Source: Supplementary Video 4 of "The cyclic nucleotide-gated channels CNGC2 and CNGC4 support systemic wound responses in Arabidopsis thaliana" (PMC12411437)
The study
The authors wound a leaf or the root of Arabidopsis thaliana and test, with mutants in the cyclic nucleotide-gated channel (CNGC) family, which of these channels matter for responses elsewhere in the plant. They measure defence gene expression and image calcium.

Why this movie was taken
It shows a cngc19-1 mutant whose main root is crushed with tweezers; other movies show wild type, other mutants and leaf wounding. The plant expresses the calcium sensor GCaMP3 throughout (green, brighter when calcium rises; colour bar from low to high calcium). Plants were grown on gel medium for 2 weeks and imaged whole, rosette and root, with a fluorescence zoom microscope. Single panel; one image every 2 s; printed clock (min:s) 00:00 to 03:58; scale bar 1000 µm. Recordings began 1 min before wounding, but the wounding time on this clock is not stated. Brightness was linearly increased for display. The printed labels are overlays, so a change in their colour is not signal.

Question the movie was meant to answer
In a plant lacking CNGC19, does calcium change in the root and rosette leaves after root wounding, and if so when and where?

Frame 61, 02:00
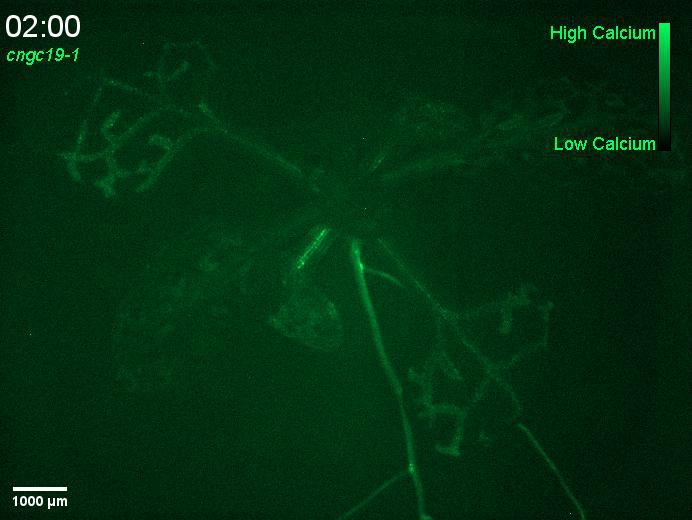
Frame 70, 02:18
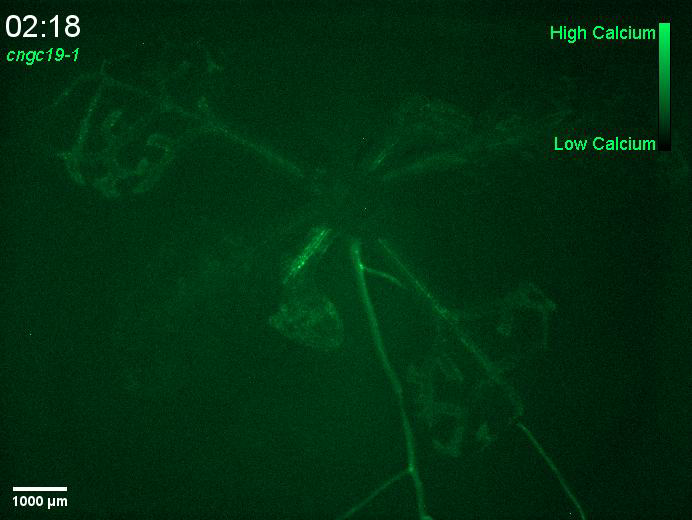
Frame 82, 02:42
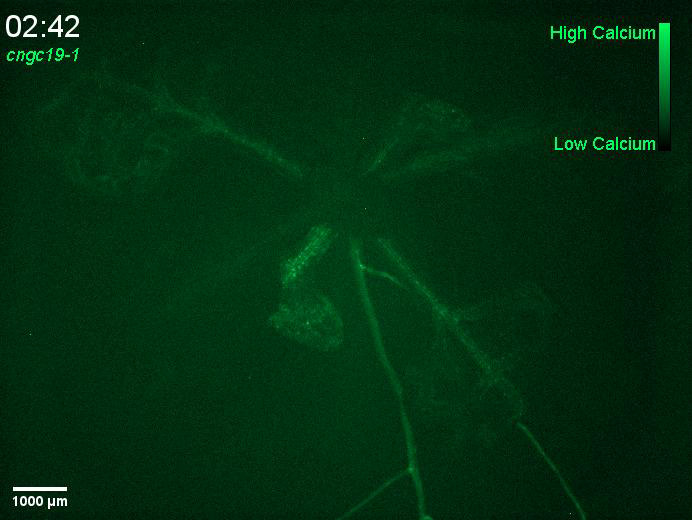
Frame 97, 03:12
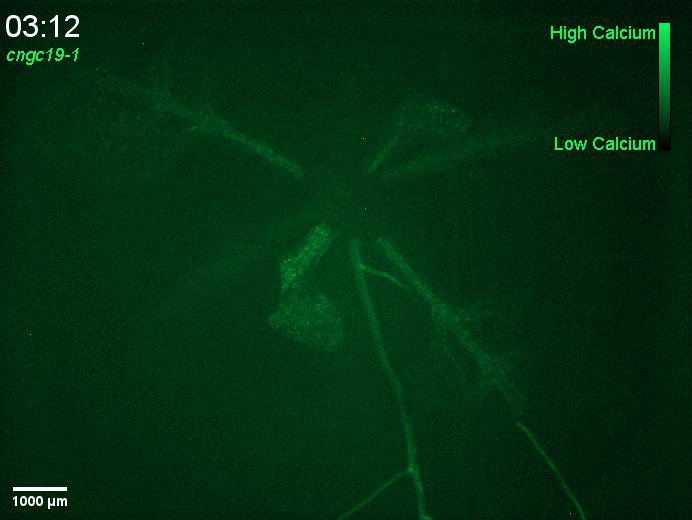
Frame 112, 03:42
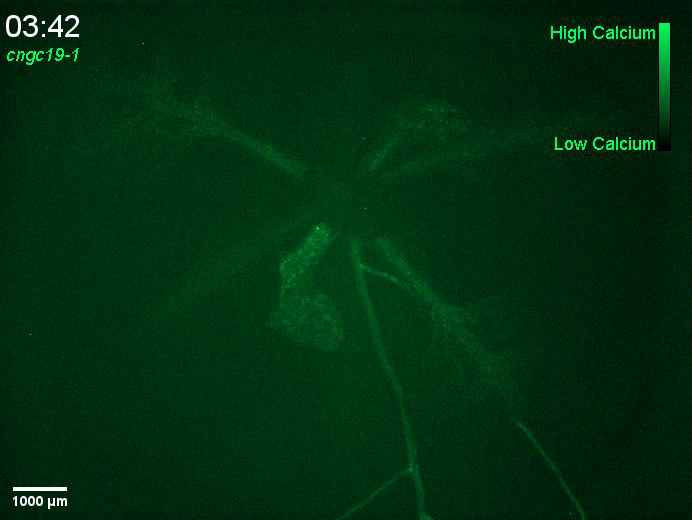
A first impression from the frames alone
The same petioles and midribs respond twice, and the slow second response covers the inner leaf while the fast pulse ended at the outer veins. In the frames, a thin beaded vein pulse passes (about 01:14-02:00) and fades inward to outward. From about 02:08 the petiole and inner midrib brighten again, broader and grainier than before. Beside the root, the early second signal looks strongest just before the first fork as well as in the petiole. The outer loops do not relight. Published work describes a fast vascular wave followed by slow spread out of veins, which fits partly. It does not by itself explain why the second phase stays proximal and exceeds the first in brightness. Inference: either different cells respond second (around the bundle), or the vein cells fire again after a short recovery, perhaps driven by a late wound chemical that has not travelled as far.

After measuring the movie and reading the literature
Slow calcium spread follows pulse in leaf stalks
In one mutant plant whose root was crushed, a thin calcium pulse ran along the leaf veins, and a slower, wider rise then grew in two leaf stalks and a main vein while the outer veins stayed dark.

Three limits first. Cell type cannot be resolved here; this is one cngc19-1 plant; and Supplementary Fig. S8 was not opened, as no calls remained.

After the root is crushed, a thin beaded calcium pulse runs along the leaf veins. Later, all three segments measured brighten slowly again. A true dip comes first in two of three: beside the root, the petiole goes 16.1, 13.2, 23.3 (90, 112, 184 s) and the inner midrib 22.3, 13.8, 19.0 (100, 124, 168 s). The upper-left petiole goes from a plateau to 21.3. The later phase is brighter in the two petioles, not in the midrib. Three of three outer-loop regions do not relight. A still root nearby argues against global drift or focus change; local petiole focus was not measured.

The bright band widens in three of three segments, and its shoulders keep rising after the centre falls. Half-rise is not later away from the base, apart from one point, so the signal does not appear to creep outward. The best reading, about 65%, is spread from the bundle into surrounding tissue. PMC9586480 describes this as a vascular wave followed by a slower wave from the veins. Why the stalk is late, and what chemical is involved, are untested.

Evidence against is real. The centre's excess over its shoulders recovers in both petioles, though not in the midrib, as renewed firing near the vein would give. The grain changes between phases (0.35-0.43 against 0.82-0.97 within a phase), but petioles shift by about a pixel, which may exaggerate the change. I give renewed firing about 25%.

Repetition is partial. Among eight petioles in three other root-wounding movies, three widen clearly, one has a distinct second peak, and two marginally exceed the first phase. In one wild-type leaf at higher zoom, flanks lag the core by about 20 s distally and a basal band persists, but no midrib segment dips. In leaf-wounded cngc19-1, four of four segments widen and one dips. Genotype, plant and leaf angle cannot be separated.

The source paper states vein-then-tissue spread and plots maximum width in Col-0, cngc2 and cngc4. Fig. 4 stops at 90 s and averages leaves. Fig. S10's averaged midrib trace has a single peak, against a general double response. What remains new is small: a proximal, late phase that is brighter than the pulse in two petioles of one plant. Confocal imaging by cell type, in several wild-type and cngc19 plants, would decide.

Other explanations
1. Renewed calcium rise in vein or bundle cells, alone or in large part: about 25%. For: centre excess recovers in 2 of 3 segments; early/late texture shared at 0.35-0.43. Against: continuous widening 3 of 3; texture mostly changes, with the shift caveat; no recovery in the midrib.
2. A late wound chemical creeping outward along the petiole: about 5%. Against: half-rise is not later away from the base, apart from one upper-left point (204 s). Sideways chemical release along the vein is not excluded.
3. Local movement, focus or display artefact: about 5%. Against: still root and background. For: petiole shifts of about 0.8-1.3 px, cotyledon about 1 px.
4. An effect particular to cngc19-1: not separable. The form occurs once clearly in wild type (Video 2) and late persistence in Video 11, so the form is not mutant-only; the larger second phase was seen clearly only in cngc19-1 material (Videos 4 and 3), and genotype, plant and leaf angle cannot be told apart. These percentages concern mechanism; genotype could modify any of them.

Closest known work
Nearest: PMC9586480 (opened, passages). Same: a primary vascular wave, then a slower secondary wave from veins into surrounding tissue. Differs: passages read give no petiole trace with a dip and larger second phase.
PMC12411437 (source, opened): vein-to-tissue spread after root wounding, maximum width in Col-0, cngc2, cngc4. Differs: no petiole time course, no cngc19 width.
PMC10975207 (opened, passages): leaf-to-leaf electrical and aequorin signals; nothing on petiole phases in what was returned.
PMC13614382, PMC12187931, PMC11850895: abstract openings only, no match seen.
Left as new: in one cngc19-1 plant, the later phase is proximal and, in two petioles, brighter than the pulse. The search covers only openly licensed papers by title and abstract.

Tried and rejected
Base-to-tip second wave: not supported by half-rise times, onset untested. Global focus, drift, background: not supported. 'Second phase is brighter': holds 2 of 3 here, fails in the midrib. General double peak: fails in most other petioles, in Video 11 midrib and in Fig. S10 averages. Corrected from my first version: the Video 11 flank lag is about 20 s, not 20-35 s; the wild-type count now includes two slow late rises; the recovery of centre excess in both petioles was omitted; '4 of 5 movies repeat' was too broad. Fixed kymographs of the left and right leaves were off-axis or crossed overlay text and not used.

